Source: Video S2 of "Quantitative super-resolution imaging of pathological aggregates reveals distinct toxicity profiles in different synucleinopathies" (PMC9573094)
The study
The authors develop single-molecule localization microscopy (SMLM) to measure the size and shape of protein aggregates linked to neurodegeneration, comparing covalently attached dyes with dyes that bind to aggregates.

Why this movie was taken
It belongs to the initial 2D imaging with a covalently attached dye, used as a reference for the other dyes. The sample is recombinant α-synuclein assembled into aggregates in vitro and lying on a coverslip; there are no cells. Some of the α-synuclein carries Alexa Fluor 647 (10% in the authors' optimised mixture), so bright signal reports emission from this dye. SMLM used high laser power on a TIRF microscope, in a buffer with a reducing agent and an oxygen scavenger. Single greyscale panel, 25 by 52 pixels, with no labels, clock or scale bar. The methods give camera recording at 20 Hz, but the playback timing and scale of this file are not stated. It was identified from file order; that it shows camera frames rather than a reconstruction is inferred from its appearance.

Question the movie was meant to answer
How is the Alexa647 signal from labelled aggregates distributed in space, and how does it behave from frame to frame?

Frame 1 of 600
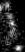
Alpha-synuclein is a small, intrinsically disordered neuronal protein, known from other work to stack into β-sheet-rich fibrils about 10 nm wide, like those in Parkinson's disease Lewy bodies. Here the recombinant protein has been assembled in vitro and lies on glass, so any change over time should come mainly from the dye rather than from growth or transport. Some subunits carry Alexa647 (about one in ten in the optimised mixture). In such buffers, strong excitation and the reducing agent, typically a thiol, drive most dyes into long-lived dark states. Molecules then return at random to emit briefly, while oxygen scavenging slows bleaching. Localizing these separate bursts is what lets SMLM trace an aggregate below the diffraction limit.

At this moment several dyes are probably emitting together: two compact, intense spots and broader patches at the other end of the field stand out from a weaker, uneven band, with almost no signal on one flank. That arrangement suggests an elongated aggregate, or several lying close together, with only part of its label switched on. A single frame cannot tell one bright dye from a cluster, and the fine lattice within the band is too affected by compression and enlargement to read as fibril structure. Recurrence at the same sites would support an immobile labelled aggregate.

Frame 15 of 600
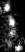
The dyes on the aggregate keep emitting from the same places while their strength changes, as expected when a fixed structure carries many molecules switching independently. Alexa647 signal recurs along one gently curved band, and its mid-band site is strong at every sampled moment without moving. The compact spot at one end seems to hold at least two label groups. An outer group gives an intense spot around frame 8 and is still lit at 13, then by frame 15 the peak lies most of a spot width nearer the band, probably because other dyes there have just returned from the dark state. This recurrence supports an immobile aggregate, or several end to end, and gives no sign of growth.

The separate spot at the opposite end is lit at every sampled moment, dimming and recovering without going dark. Several overlapping dyes could do this, as could one long-lived emitter. By contrast, a spot on the otherwise dark flank is present only in frames 8 to 10. That is closer to a single-dye burst, perhaps from a stray labelled monomer or small aggregate, though a molecule briefly touching the glass would look similar.

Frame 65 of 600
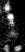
Different dyes along the aggregate are taking turns to emit, so the signal redistributes while the underlying protein probably stays fixed. The mid-band site stays intense through frame 61 and weakens only by 65. A neighbouring site nearer the compact end spot is already lit by frame 30, strengthens around 57 and now dominates. Seeing both on together for some thirty frames favours a handover between separate labels over a molecule sliding along the fibril.

The compact end spot falls almost to background at frame 48 and is bright again at the same place by frame 52. This loss was therefore not permanent bleaching of every dye there: either the same dye left a dark state or another switched on within the unresolved spot. Beyond the band's diffuse far stretch, a compact source lights around frame 26 and has gone by 31. Patches beside the band also come and go, while the separate spot persists but is dimmer now, still suggesting overlapping or long-lived emitters. The shared curved path continues to support one elongated aggregate, or several end to end, with uneven emission at any moment.

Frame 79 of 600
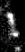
Emission shifts along the aggregate again, and a third stretch of the band joins in. Between the mid-band site and the separate far spot, dyes that were barely detectable at frame 65 switch on sharply at frame 67, dim around frames 72 and 77 and are strong again now. Their peak lies slightly to the dark-flank side of the earlier faint glow, probably because different labels within that stretch are active.

The neighbour site is saturated through most of this interval and the mid-band site never goes dark, so by frame 77 the two blur into one continuous segment. Both sites were already known, so this is overlapping emission, not fibril elongation. Such overlap hampers SMLM, because a fit is drawn toward the centre between two real molecules (PMC8460687).

The compact end spot fades in stages over frames 72 to 77 and stays weak. Its earlier recovery makes another dark period as plausible as bleaching. The separate far spot dips at frame 72, recovers, and is weaker again now, while the patch beside it has gone dark.

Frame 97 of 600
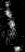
Fewer dyes now emit across the whole aggregate: its summed signal, fairly steady until about frame 70, falls to roughly half by frames 91 to 97. Net loss of dyes to long dark states and bleaching would produce this. The third stretch loses its compact burst between frames 83 and 85, leaving only a diffuse glow. That is what one or a few dyes going dark would produce, while others nearby contribute faint, unresolved light.

The neighbour site stays intense through frame 85, dims at 88, rebounds at 91 and then falls. From frame 86 another label group lights between it and the compact end spot, more than a spot width away, and it outlasts the neighbour site. Different labels therefore dominate, with no need for the fibril to move. The mid-band site also recovers at frame 91, and by 94 a dark gap separates it from these sources, which supports distinct groups of emitters. The gap need not be a break in the protein.

The separate far spot dips at frame 91 but is bright again at 94, while the neighbour fades, so these rapid changes are local rather than a change in illumination or focus. The compact end spot partly returns at frame 97, so its earlier fading was not complete bleaching of that site.

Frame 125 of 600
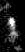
Dyes in one stretch of the aggregate fall silent, then a strong burst begins in the next. The neighbour site has faded by frame 108. The group between it and the compact end spot outlasts it, still emitting as a small spot at 111 and gone by 114. Active labels in both places have entered dark states or bleached, and only a later return could tell these apart. The mid-band site also fades to a faint glow by frame 116, then flares from frame 122. Its peak lies toward the silent neighbour, so different labels probably dominate there now. One or several dyes could have switched on; the signal looks saturated, so its brightness cannot count them.

The separate far spot almost vanishes at frame 102 and is intense again by 106, which suggests few dyes are active there at once. The patch beside the band does the reverse, flaring at 102 and gone by 111, so the switching is local.

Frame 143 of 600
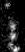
The mid-band dyes stay active through frame 134, then most fall silent by frame 137, and emission passes to the third stretch. The small peak left at 137 lies closer to the third stretch, as does the partial recovery at 143, so the bright burst was probably hiding weaker labels next to it. If each movie frame is one 20 Hz exposure, the burst lasted at least about half a second. That is long for a single Alexa647 at high laser power, so overlapping or repeatedly switching dyes are likely.

The third stretch gathers into a compact peak at frame 134, dims at 137, bursts strongly at 140 and is weaker at 143, all at nearly the same place. This again fits an immobile aggregate. The separate far spot stays lit while the band dims, which argues against a focus or laser change. By frame 143 it has brightened and its centre has moved toward the patch beside the band, which is emitting again, so different labels probably dominate there. The neighbour site shows no clear return.

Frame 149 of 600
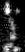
Labels near the compact end spot switch on abruptly, giving one of the strongest bursts so far. That site glows moderately through frame 148. By 149 it is intense and its peak has jumped toward the band, with emission remaining at the old position. A jump within one frame fits additional dyes leaving dark states better than protein moving or growing, though saturation prevents counting them.

On the dark flank, a faint spot appears at frame 146, strengthens by 148 and persists at nearly the same place. Lasting several frames, it is more likely dye attached to the glass or to a small separate aggregate than a freely diffusing monomer, but a brief binding event remains possible.

The patch beside the band also becomes strongly active from frame 145, while the separate far spot stays lit. Diffuse emission now links the third stretch, mid-band and neighbour regions, with faint signal reaching toward the end spot at frames 144 and 147 to 149. The neighbour region was therefore probably not fully bleached, and its dark gap need not have been a break.

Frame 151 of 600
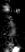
Labels near the compact end spot fall silent almost as abruptly as they switched on. The burst stays intense through frame 150 and is mostly gone by 151, leaving a moderate glow with its peak still near the burst site. If these are 20 Hz exposures, the burst lasted only about 0.1 s. That is much shorter than the earlier mid-band burst and fits one or a few Alexa647 dyes visiting the emitting state, though fast bleaching would look the same.

At the opposite end, labels on the side of the far spot facing the patch beside the band flare to saturation at frame 150 and hold at 151, while the patch weakens. Their centre lies more than half a spot width from where the far spot began, so a different label group probably dominates there. These opposite changes again point to local dye switching rather than focus or laser power. The third stretch also loses its compact peak by frame 150, and the rest of the band fades to a diffuse glow along the same path.

The dark-flank spot persists through frame 151, which strengthens the case for attached dye; its changing internal pattern is probably compression.

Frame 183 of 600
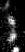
Labels at the mid-band site and in the third stretch return strongly, while the neighbour site stays weak. The band glows only diffusely to frame 162. By 167 moderate emission spans the neighbour and mid-band sites; it dims at 178, then the mid-band site is intense at 183, when the third stretch also bursts. Both peaks lie close to where those sites burst before, so the mid-band silence since frame 137 was mainly reversible dark states, not complete bleaching. The neighbour site's quiet labels could still be in either condition.

From about frame 175 to 179 weak emission runs from the compact end spot into the band. It peaks where a source was lit around frames 86 to 113. This strengthens the case for one continuous aggregate with sparse emitting label there, although blur from separate aggregates could also bridge the gap. The end spot is faint again by 183.

The dark-flank spot stays put through frame 175 and vanishes within one frame. Lasting about 1.5 s at 20 Hz, it fits attached dye that then went dark, bleached or detached. The saturated source beside the far spot holds throughout, suggesting overlapping or unusually long-lived emitters, a poor source of isolated localizations.

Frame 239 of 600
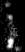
The third stretch gives a long burst, activity then moves to the far end of the band, and the saturated labels beside the far spot switch off. The third-stretch site turns on within one frame at 203, stays intense through 233 and is weak by 234. From frame 229 a lobe farther along the band is saturated, joined by a second lobe that is strong by 239. The first lies close to a compact burst seen around frame 192. These are fixed sites taking turns, not fibril extension.

The source beside the far spot is saturated from frame 150 to 232, about 4 s at 20 Hz, and loses most of its signal within one frame. Such a step fits one dominant emitter going dark or bleaching better than many independent dyes, although so long a bright state is unusual for Alexa647. The original far-spot labels are left, fading to a dim spot by 239.

The neighbour site returns at frame 200 and recurs through 239, so its long silence was mainly reversible. Alexa647 dark states can last up to tens of seconds (PMC4444241). The mid-band site beside it weakens by 220, is bright at 230 and has faded by 239. Diffuse signal still follows the band.

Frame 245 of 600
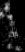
The two label groups at the far end of the band switch off separately, confirming that the two-lobed source was not a single emitter. The lobe nearer the third stretch stays intense through frame 240 and is nearly gone by 241. Its partner dims at 240, returns from 241 to 244 and is weak at 245. If these are 20 Hz exposures, such changes within 50 ms fit dyes entering and leaving dark states, with no need for the protein to move.

Near the compact end spot, emission strengthens from frame 243 and its peak lies closer to the band, the same direction as in the frame 149 burst. The same or nearby labels have probably switched on again. The separate far spot brightens at frame 240, then stays moderate, from its original position; the neighbouring label group that was saturated until frame 232 has not returned, so bleaching of that group remains possible.

At frame 245 a spot appears off the band, on the side away from the dark flank. Only fainter signal was there or nearby before, so recurrence is needed to separate attached label from a passing molecule.

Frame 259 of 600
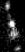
Emission passes from the neighbour site to the mid-band site. The neighbour site, nearer the compact end spot, is strong at every sampled moment from frame 247 to 254, then weakens by 257 and is faint at 259. The mid-band site is already emitting at frame 250 and bright at 254, when both are lit and blur together, then reaches saturation by 259. That overlap again fits separate labels in a fixed aggregate better than a molecule sliding along it. Several dyes probably contribute to the final burst.

The compact end spot again shows more than one label group. A small source on its outer side dominates from frame 250 to 254, then the band-side emission seen at 245 returns by 257.

The off-band spot was present at frame 245 alone and does not recur, so a single-dye burst or passing molecule remains possible. The patch beside the band also goes dark, while the far spot and the diffuse third stretch stay lit.

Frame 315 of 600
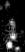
Label activity shifts to the far end of the aggregate after a quieter spell. At frame 268 the third stretch brightens broadly while the previously saturated mid-band site is weak. By 278 that site is strong again and the third stretch faint, so the two regions switch independently. From 287 to 306 both give mostly diffuse emission, probably from overlapping, unresolved dyes.

The patch beside the band flickers on around frames 271 and 301, is emitting by 306 and is saturated at 315. Its peak then matches the second lobe of the frame 239 source, but the strong source that lights with it lies back in the third stretch, at the site of the earlier third-stretch bursts. Return after silence fits reversible dark states in attached Alexa647, although previously silent labels nearby could contribute; growth is not needed.

The neighbour site has gone dark by frame 280 and stays so at later sampled moments. The far spot persists, dimming at 278. Of the faint spots on both flanks at 315, the one beside the end spot lies near a flank source present early in the movie, which favours attached label; the other could be a passing molecule.

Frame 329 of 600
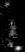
The strong emitters at the far end fall silent at different times, and the mid-band site gives a burst before the band quiets. The patch beside the band has almost gone by frame 317. The third-stretch source fades at 317 but recovers and stays strong through 321, so the two went dark independently. The mid-band site is already rising, is intense from 320 to 322, breaks up by 324 and is diffuse by 327. If these are 20 Hz exposures, that burst lasted well under half a second, consistent with a few Alexa647 dyes visiting the emitting state.

The patch is dark at frames 320 and 322, then returns at moderate strength from 323, centred slightly nearer the far spot, so probably only some of its labels, or different ones, are active. The far spot dims at 317, recovers by 320 and stands out as compact at 329, while the band dims, which again argues against a focus or laser change. The dark-flank spot of frame 315 is gone by 317, favouring a brief dye burst or a passing molecule.

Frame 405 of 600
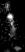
Labels at the neighbour site return to strong emission, after that site had been nearly dark since frame 280. It glows weakly at frame 380, is a faint fringe at 392, switches on over two frames to saturation at 398 and is still saturated at 405. The mid-band site, bright at 342 and moderate at 392, is still lit. The silence, about 6 s at 20 Hz, was therefore probably a reversible dark state, though previously unseen labels could contribute.

On the dark flank a spot lights from frame 343 to 350 at the same place as the brief spot of frames 8 to 10, within a tenth of a spot width. Dye fixed to the glass explains that return better than two chance visits, and it shows that the field has hardly drifted.

At frame 354 a broad patch emits in the usually dark region between the end spot and the band. By 359 a similar spot lies off the aggregate's path and it is gone by 367, so a passing molecule is at least as likely as fibril label.

At the far end, the separate spot dims at 367 as a source lights on the outer side of the patch beside the band. Another, at the field edge, recurs from 380 to 405, suggesting attached label. The mid-band and third stretch remain diffuse.

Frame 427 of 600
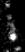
Labels at both ends of the band burst in overlapping turns, and by frame 427 the strongest emission has passed to the end facing the far spot. The neighbour site, nearer the compact end spot, is saturated through frame 412, dims to less than half by 413 to 417 while emission continues at the mid-band site, and is intense again at 420. Such a brief dip fits some Alexa647 labels entering and leaving dark states while others stay on.

Between frames 417 and 420 the far end of the third stretch has also lit; it weakens slightly around 423 to 425 and is saturated at 427. Both sites are bright together at 420, joined by diffuse emission along the same curved path, so separate labels on an immobile aggregate explain this better than movement.

From frame 423 to 426 strong emission fills the region between the neighbour site and the end spot, appearing and vanishing within single frames. A source has been seen near here before, which adds support for sparsely labelled protein joining them. The field-edge source returns at 427, consistent with attached label, while the far spot stays lit, though weakly at 423.

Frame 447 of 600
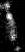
Labels at the far end of the third stretch dim without going dark, and emission builds at the neighbour site, closest to the compact end spot. The third-stretch burst is still saturated at frame 432, weaker by 434, and keeps a moderate peak at the same place through 447. The neighbour site is already brightening at 430, dips at 440, and is saturated at 444. The overlap and the fixed positions again fit independent Alexa647 switching on an immobile aggregate.

Faint emission bridges the neighbour site and the end spot in most samples from frame 430 onward. This adds support for sparsely labelled protein there, although blur from two bright sites could contribute.

A source beside the end spot, away from the dark flank, appears by frame 440 and holds through 447. A source lay near here in the opening frames and again around frame 225, so this probably reflects attached label, perhaps on a separate small aggregate. The field-edge source fades and is gone by 447, while the far spot persists, dimming at 437.

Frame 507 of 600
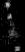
Labels at the far end of the third stretch, lit since frame 417, rise to saturation again and then switch off together. The site is moderate at frame 457, saturated from 463 to 478, and at 479 loses nearly all its light within one frame. Such a step after a long bright spell fits one dominant emitter, or tightly coupled dyes, going dark or bleaching better than many dyes switching independently.

The mid-band site is strong from 463 to about 490 and nearly dark at 500 and 507. The neighbour site is lit at every sampled moment but varies in strength, so the two again switch separately on a fixed structure. The compact end spot becomes intense at about 484 to 495, and around 490 emission runs unbroken from it to the neighbour site, more support for a single aggregate although blur between bright sites contributes. By 507 the middle of the aggregate is faint while both end sites remain clear. Random switching could explain this; lasting bleaching would require continued silence.

The patch beside the band and the field-edge source are lit at 457 and gone by 467. The source beside the end spot has vanished by 449, so it may have been attached label that went dark, or a molecule that left.

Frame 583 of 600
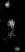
Labels at the neighbour and mid-band sites recover strongly, then activity passes from the neighbour site to the mid-band site. The neighbour site is saturated from about frame 515 to 524, still intense at 532, weaker from 545 to 578 and dark by 583. The mid-band site has brightened by 532, varies, and is the strongest part of the band at 583. Both are lit together at many moments, so separate dyes on a fixed aggregate explain this better than sliding.

The third stretch brightens moderately at 532, and by 570 faint emission follows the same curved path. The quiet middle at 507 was therefore mainly dark states rather than complete bleaching, and enough Alexa647 survives to outline the aggregate late in the recording.

At the far end, one patch beside the band is lit from about frame 536 to 546, then another, more than half a spot width away, bursts to saturation from 550 to 556. A source on the flank away from the dark side switches on within one frame at 533 and off at 549, about 0.8 s at 20 Hz. It is twice as broad as an isolated spot, which suggests a dye out of focus above the glass or moving during exposure. The source on the dark flank at 545 is briefer. The field-edge source recurs at 520 and faintly at 570. Both end sites persist.

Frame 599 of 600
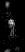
Labels at the mid-band site stay the most active on the aggregate to the end of the recording, flaring to saturation at frames 588 and 596 with a dimmer spell between. If these are 20 Hz exposures, the flares are about 0.4 s apart, so dyes re-entering the bright state, or different dyes taking turns, fit better than one steady emitter. The neighbour site, dark at 583, glows faintly from 586 to 598 and is nearly dark at 599, so its earlier silence was not complete bleaching.

The third stretch stays diffuse along the same path. The far spot nearly vanishes at 591 and only partly recovers, while the compact end spot dims but persists. At 599 the field-edge source beside the far spot lights again at its earlier place.

Over the whole movie, Alexa647 remains bound to fixed sites that switch independently, outlining an immobile aggregate with no sign of growth. The summed signal has fallen to about a quarter of its opening level, unevenly and with partial recoveries, so dyes are being lost to bleaching or very long dark states. Persistent overlap still limits single-dye localization there.

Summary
Recombinant α-synuclein, known from other work to stack into β-sheet fibrils, lies on glass with Alexa647 on some subunits. Strong light and a reducing buffer hold most dyes dark, and random returns produce bursts. Emission recurred along one curved path throughout, so the protein probably stayed fixed while its labels switched. The summed signal fell to about half between frames 70 and 95 and to about a quarter by the end, with partial recoveries, as expected if dyes are lost to bleaching and very long dark states. The mid-band site flared at frames 122–136, went quiet, and returned at 183. The neighbour site faded by 108, returned at 200, was nearly dark from 280 to 396 and saturated from 398, so those silences were mainly reversible; Alexa647 dark states are known to last up to tens of seconds (PMC4444241). A label group beside the far spot was saturated from 150 to 232, vanished in one frame and never regained that strength. The third stretch burst at 203–233 and was lit at 417–478, also ending abruptly. At 599 the mid-band site still emitted and both end sites persisted weakly. If these are 20 Hz exposures, the recording lasted 30 s. Nothing indicated growth or transport.

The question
The movie answers this partly. Alexa647 signal is concentrated in recurring sites along one curved band, about one blurred spot wide except in the third stretch, where it is roughly twice as wide. With the end spot and the patches continuing the curve, the path is about eleven spot widths long; the far spot lies off it (frames 1, 125, 239, 405, 599). From frame to frame, sites brighten and dim independently: the burst near the end spot collapses between 150 and 151, and the two lobes of 239 switch off separately by 245. Dark sites return, and the far spot stays lit while the band dims (137, 329), arguing against focus or laser changes for these events. One dark-flank site lit at 8–10 and again at 343–350 in the same place, so drift was negligible. Saturation, overlap and compression prevent dye counting, and the missing scale and confirmed timing prevent absolute size or kinetics. In the paper's companion movie of the reversibly binding dye ProteoStat, on other aggregates, the signal fell by only about a third over the same number of frames, consistent with exchange of bound dye, though the display scaling of both files is unknown.

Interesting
First, the stretch between the end spot and the band is often dark but emits at frames 86–113, 150, 175–179, 423–426, near 490 and at 568, always on the line joining them. It could be sparsely labelled fibril, or blur between separate aggregates. Confidence is moderate. Correlative AFM, or a dye that binds unlabelled protein, could decide.

Second, the neighbour and mid-band sites and the far end of the third stretch give repeated strong bursts, while other stretches mostly glow diffusely. Some bursts last seconds and end within one frame, as if one emitter dominated, although Alexa647 bright states last only milliseconds at the highest laser powers (PMC4444241). I am fairly sure of the pattern but not its cause: uneven labelling, dye crowding with energy transfer, or local environment. Varying the labelled fraction and comparing many aggregates would help; stepwise bleaching in non-blinking buffer could count dyes.

Third, off-band spots differ in behaviour. One on the dark flank stayed from 146 to 175, another recurred in place after more than 330 frames, one at 245 lasted a single frame, and a broad one at 533–548 may have been above the glass. The first two are probably attached dye; the others could be monomers exchanging with solution or glass. Confidence is low. Monomer-only and washed controls, with single-particle tracking, would test this.

